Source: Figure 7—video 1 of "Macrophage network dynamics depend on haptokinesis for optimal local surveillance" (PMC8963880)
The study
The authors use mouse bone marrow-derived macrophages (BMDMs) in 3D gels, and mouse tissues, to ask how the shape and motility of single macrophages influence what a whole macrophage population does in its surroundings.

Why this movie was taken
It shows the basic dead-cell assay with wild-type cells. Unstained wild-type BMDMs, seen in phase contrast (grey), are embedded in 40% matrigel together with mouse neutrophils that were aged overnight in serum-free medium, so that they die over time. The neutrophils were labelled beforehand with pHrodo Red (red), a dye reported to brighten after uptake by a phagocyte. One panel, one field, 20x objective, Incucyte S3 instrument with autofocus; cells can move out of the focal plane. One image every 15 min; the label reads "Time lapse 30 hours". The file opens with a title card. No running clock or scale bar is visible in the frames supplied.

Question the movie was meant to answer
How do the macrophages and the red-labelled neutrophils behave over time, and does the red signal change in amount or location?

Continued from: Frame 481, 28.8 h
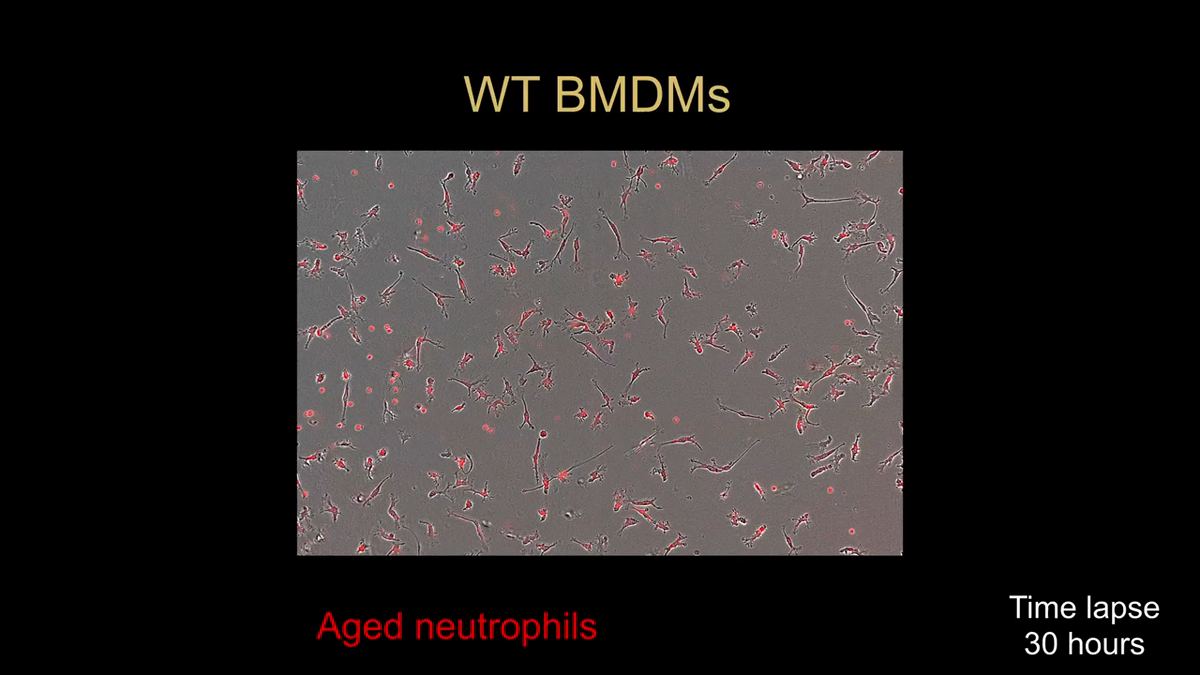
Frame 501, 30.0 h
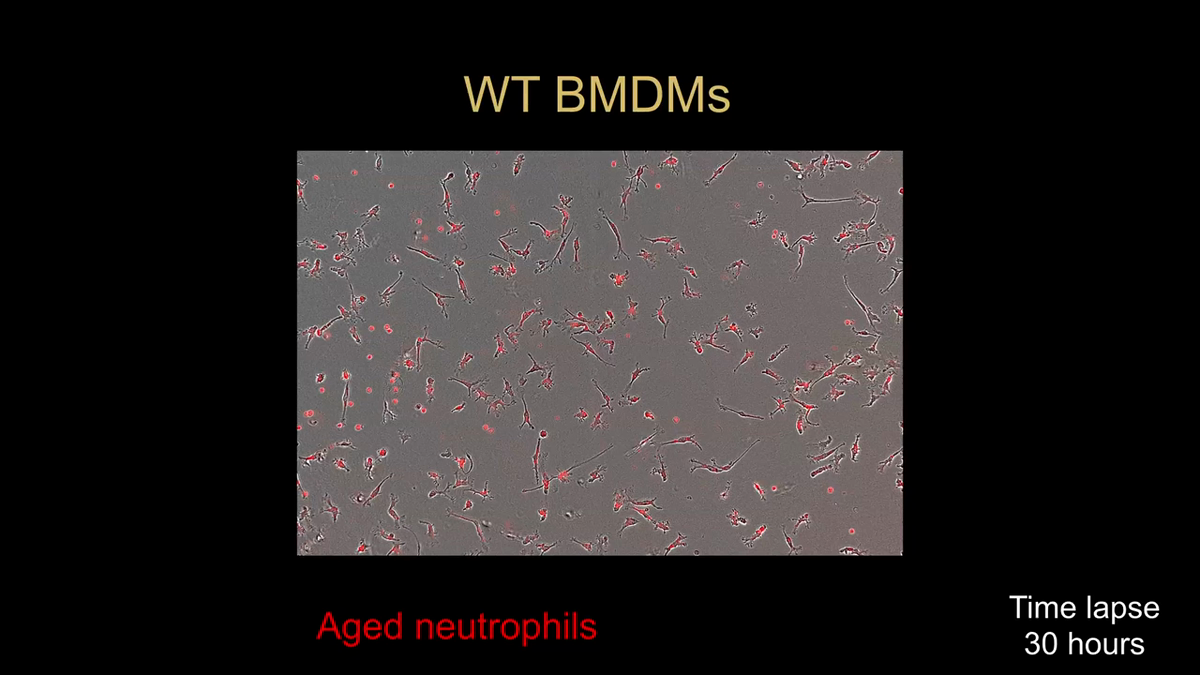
The macrophages and neutrophils show no biological change because the last image, 30 h after the first, is being held: every process, contact and pHrodo-loaded body keeps its place and outline. The touch between the long spindle and the rounded, pHrodo-positive macrophage therefore cannot be called stable or broken.

This end state shows about 40 stationary neutrophils where there were roughly 450, most of the survivors in the formerly crowded region, while nearly all the remaining signal elsewhere lies in macrophages. Together with the engulfments seen along the way, this shows efferocytosis by mobile single cells. A net rise in pHrodo did not occur: the displayed signal over the field is about a quarter of its opening value. The surviving free neutrophils are only slightly dimmer than at the start, whereas signal in moving macrophages is about half as strong. Bleaching would have dimmed both, so cargo probably loses signal as macrophages degrade it. In other work pHrodo signal drops by about 6 h after engulfment, probably through lysosomal breakdown of the labelled protein [PMC11024195].

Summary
Aged neutrophils die where the matrigel holds them, so macrophages must come to them, probably by actin-driven protrusion, integrin grip and myosin-powered retraction. Times here are hours of imaging, from the first image to the last at 30 h; the labels also count card and held time. At the start, short, branched macrophages stand among about 450 stationary pHrodo-positive neutrophils, densest on one side. By 1.25 h many macrophages are elongated and crawling. Stationary neutrophils then fall to about 240 by 12 h, 105 by 21 h and 40 by 30 h. Fewer are eaten per hour as they run out, but the fraction removed per hour rises from about 5% to 12%, so the macrophages as a population do not tire. Several engulfments are visible: a corpse cupped at a macrophage's flank (12.25 h), a touching pair shared by two cells (about 23–24 h) and a lone corpse (28.0–28.5 h). Macrophages touch in clusters and chains that form and dissolve, so a fixed network is not seen.

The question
Location changes clearly: pHrodo moves from round, stationary neutrophils into elongated, moving macrophages, and corpses tend to vanish when a macrophage comes beside them. Macrophages stay motile, whereas neutrophils keep their places until they disappear, mostly at nearly full brightness. Amount falls: displayed pHrodo drops to about a quarter. Surviving neutrophils dim only slightly while macrophage signal roughly halves, so bleaching alone does not explain this. In the companion movie, total signal stays steady for 23 h where β1 integrin-deficient macrophages hardly move, but falls about sixfold with wild-type cells. That supports clearance by mobile macrophages. Acidification itself is not resolved, because free neutrophils already glow and no lasting brightening follows uptake.

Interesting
1. Waiting, not swallowing, seems to limit clearance. Corpses sit beside macrophages for hours, yet cups close within 15–30 min, and one corpse is eaten after 28 h. Another pair outlasts the recording, although macrophages pass one neutrophil width away and one touches it. I am confident of the delay, less of its cause; depth or weak recognition could explain it. Confocal stacks with annexin V could separate these.

2. pHrodo dims inside fed macrophages. Other work sees pHrodo signal fall by about 6 h after engulfment, probably through lysosomal breakdown of the label [PMC11024195]; dilution by spreading could add to it. I am confident of the fall, moderately of the cause. A protease-resistant second label, or blocking lysosomal proteases, would test it.

3. Loaded macrophages re-choose their fronts while their bodies move little (22–24.5 h), then advance (24.5–25.5 h). Competing adhesions may set direction. I am moderately sure of the behaviour, less of the mechanism. LifeAct and talin reporters, with myosin or integrin inhibition, could test it.

